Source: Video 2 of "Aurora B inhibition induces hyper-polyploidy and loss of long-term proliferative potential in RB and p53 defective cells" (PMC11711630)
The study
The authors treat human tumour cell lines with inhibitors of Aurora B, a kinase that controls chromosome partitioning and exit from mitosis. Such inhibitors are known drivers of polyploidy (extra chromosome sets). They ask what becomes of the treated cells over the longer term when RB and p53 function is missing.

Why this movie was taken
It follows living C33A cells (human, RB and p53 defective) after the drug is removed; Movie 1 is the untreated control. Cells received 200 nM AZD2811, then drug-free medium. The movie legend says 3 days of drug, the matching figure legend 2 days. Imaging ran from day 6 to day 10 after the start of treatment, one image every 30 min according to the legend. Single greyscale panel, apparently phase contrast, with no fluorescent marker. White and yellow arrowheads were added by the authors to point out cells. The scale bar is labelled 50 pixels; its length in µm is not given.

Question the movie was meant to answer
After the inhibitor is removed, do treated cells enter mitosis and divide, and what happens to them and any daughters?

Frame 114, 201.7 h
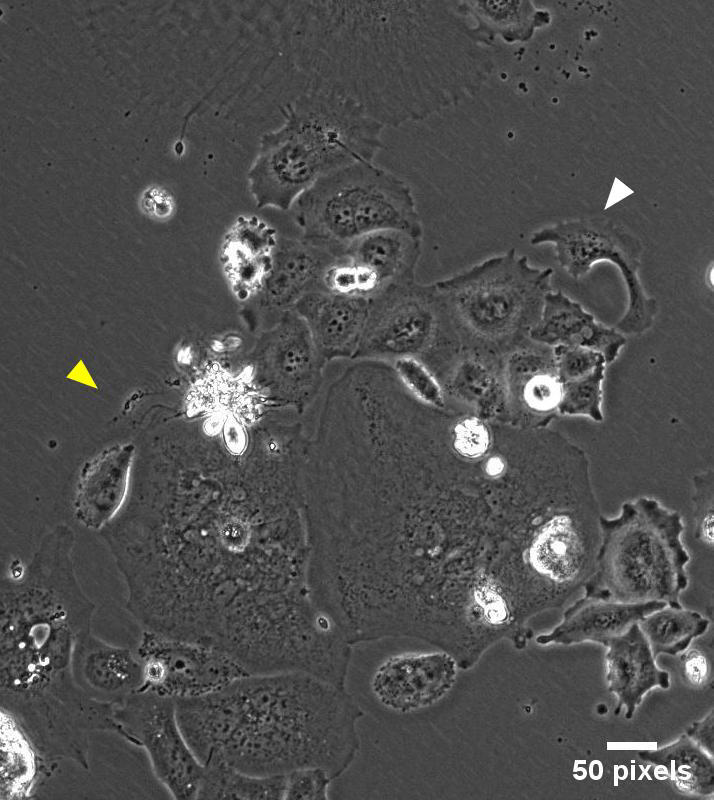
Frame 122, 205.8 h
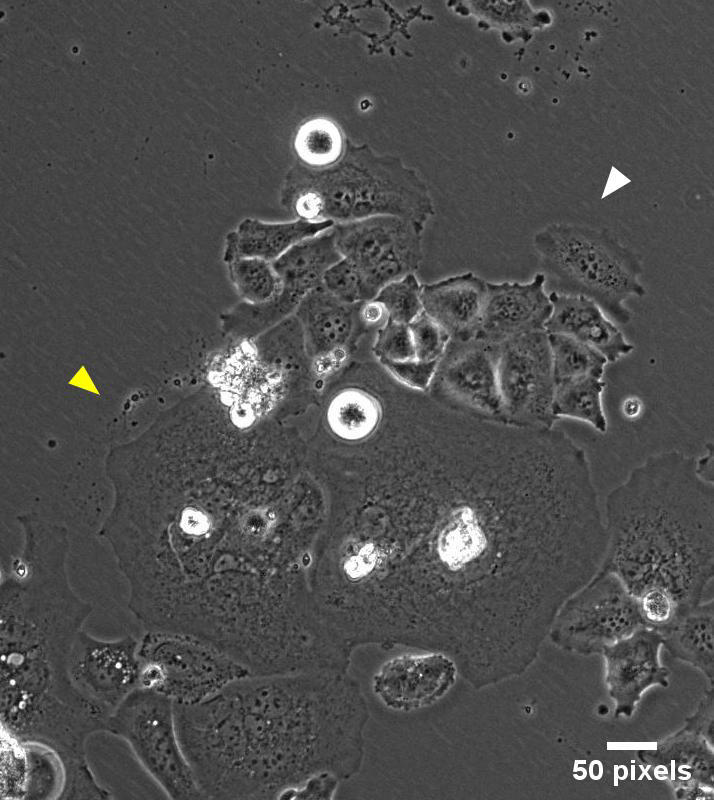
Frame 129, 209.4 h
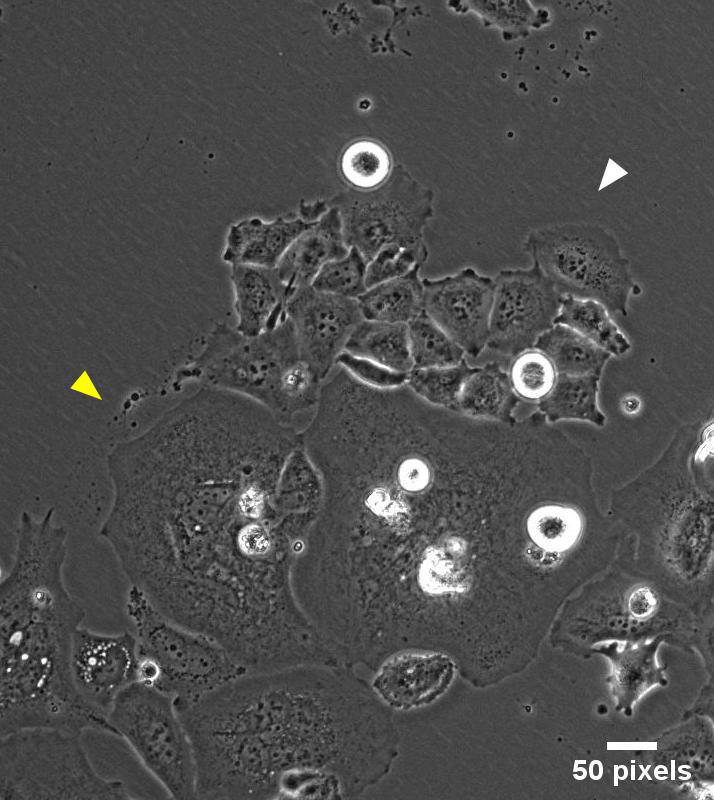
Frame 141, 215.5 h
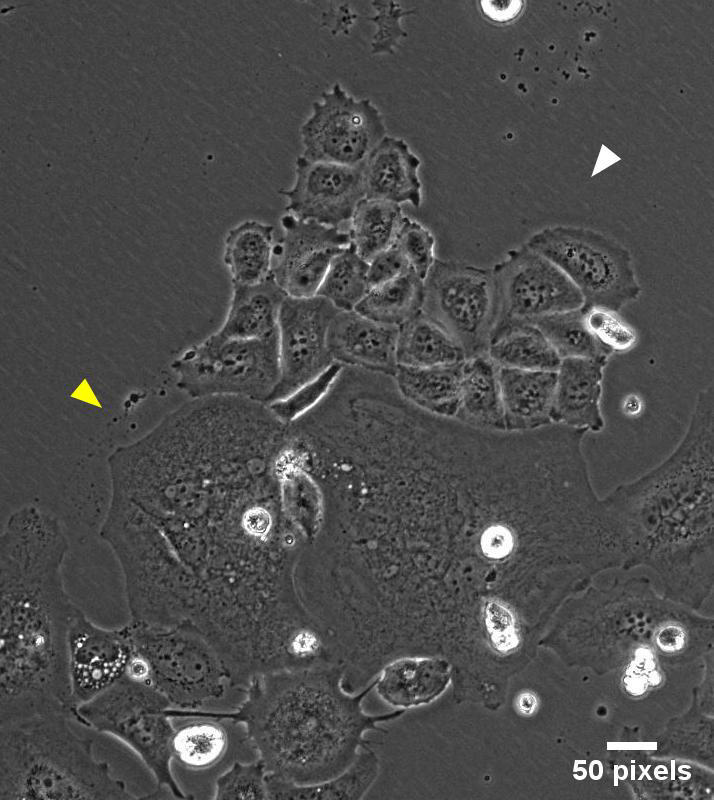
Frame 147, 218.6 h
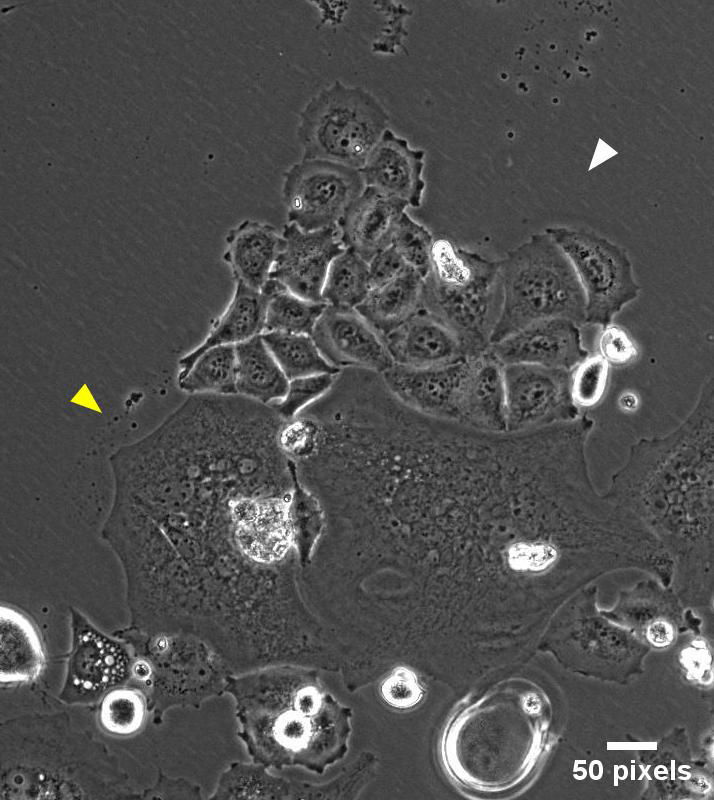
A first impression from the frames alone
A small cell may be overrun by the giant, stay hidden for about a day, then be uncovered. Seen: a small nucleated cell beside the arc-shaped sheet is present at 201.2 and 201.7 h. By 204.3 h it is no longer at the margin, where the giant has expanded into the space the arc left. From 204.3 h a thin bright slit or spindle outline lies inside the giant and persists to about 229 h. When the giant's lower margin draws back into an arch (229.8 to 238 h), a small lens-shaped dark cell appears at that edge close to the slit. The same giant showed outlines over its centre at 165 to 172 h, and small cells were uncovered when it contracted at 175.7 h. Inference: giants may repeatedly cover or enclose small cells that survive. Hidden cells would be missed in counts and could be misread as internal partitions or as daughters of the giant. Identity across the gap rests on position only.

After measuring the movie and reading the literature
Giant cell hides a small cell, then uncovers it
In one drug-treated film, one of three small outlines followed inside a flattened giant cancer cell was uncovered as a separate nucleated cell, but the small cell named in the original report rounded up and left its place, so it is not shown to be what appeared at the giant's edge a day later.

What cannot be tested comes first: this film has no membrane label and no depth, so whether a small cell lies over, under or inside the giant is unknown, and so is the cause.

The reader suspected that a flattened giant cell, formed after Aurora B inhibition, ran over a small neighbour, hid it for a day and gave it back. That particular story fails. The small cell is intact at 201.7 h; half an hour later its place holds a contracting body on retraction fibres, with a bright sphere nearby, and by 203.2 h only specks remain. Texture in its footprint falls from about 30 to 7 and tracking fails. Its fate is unresolved. The slit thought to be its hidden body was already there at 198.1-199.7 h, although it then faded for two hours.

The general idea has one good example. I followed three outlines inside this giant. One of three, at 167-172.6 h, was uncovered at 174.6 h as an attached nucleated cell while the giant contracted, before the giant rounded. It stayed at the margin for 27 h and is the very cell from which the reader's story began. One of three, the later slit, ended as a dotted body partly protruding at the retracting edge from 229.3 h. The third was lost when the giant rounded.

Measurements also went against this reading. A test for closed outlines separated both earlier lenses from control sites at 172.1 h, but only one of the two at 170 h, and did not separate the late outline at any useful margin. Tracking of the left lens scored below two of six control patches. Identity therefore rests mainly on watching frames in order, and the late case could be a fold.

I favour reversible overlap by a thin spreading cell. Enclosure is less likely, as there is no round vacuole. The other treated film shows one partial overlap; none was seen in the sampled control, which has few flat giants.

In the passages I read, the paper does not mention covered cells. It cites this giant for buds with little or no DNA, supported by fixed cells; Figs 3 and S4 do not show covering. One small cell here was not made by the rounding at 175 h, though it may be an older daughter, and no miscount is shown. Senescent breast cancer cells are known to overtop neighbours, sometimes without internalising them. What remains new is one unlabelled example of covering and release: a caution, not a mechanism.

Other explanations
1. Entosis or enclosure with live release: about 12%. For: engulfment by drug-treated cancer cells is known. Against: hidden object stays flat and elongated, no round vacuole; not excludable without z-data.
2. Fold, fibre or nuclear lobe of the giant: about 30-35% for the late slit, 10% for the left lens; open for the right lens, whose round nucleus-like disc (f58-60) could belong to the giant. For: one border only at f117-150, ring test negative late. Against: dotted end protrudes in line with the slit.
3. Internal partition, daughter or bud of the giant: about 8% for the left cell. Against: outlined from f46 and uncovered at f61, before the rounding at f62-63. For: it may be a daughter of an earlier contraction; several pieces spread at f64-68 and some may be true daughters.
4. The f113 cell rounded and moved under the giant: about 5%. For: a sphere lay near (190,530) at f116, by the slit. Against: slit at f107-110, before it left. Whether the f113 cell died, detached or moved is unresolved.

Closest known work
Nearest, opened: PMC9632905. Doxorubicin-treated senescent MCF-7 and 4226 cells contact, overtop (about 10-90%), round up, internalise and digest neighbours; its counting corrects for cells overtopped but never internalised. Same: a drug-treated cell spreads over live neighbours, sometimes without internalising. Differs: senescent cells, untreated prey, labelled confocal; the passages read do not follow an overtopped cell for hours and its release. What is left as new: one unlabelled example, in an AZD2811-treated C33A giant, of covering seen for about 7 h and reversal with the cell still attached 27 h later.
Also opened: PMC9957731 (entosis and intracellular cells in ovarian giant-cell organoids, a different setting), PMC5505699 (entosis driven by mitotic rounding), PMC2927909 (cells with contact inhibition do not crawl over neighbours, malignant cells show less of it).
Abstract only: PMC7563411 (internalised cell can stay viable and leave its host), PMC6076230 (engulfment by mutant p53 cells).

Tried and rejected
F113-to-f169 identity: rejected. Slit as product of the vanished cell: rejected, slit already at f107. Ring test as proof of a closed late outline: failed, so the late case is downgraded. Template tracking as independent proof of the left lens: not specific, 2 of 6 controls score higher. Right lens fate: lost at f62. Origin of hidden cells at f12-26: fading small cells seen, identity not secured. A first, heavier version of these tests returned no output.

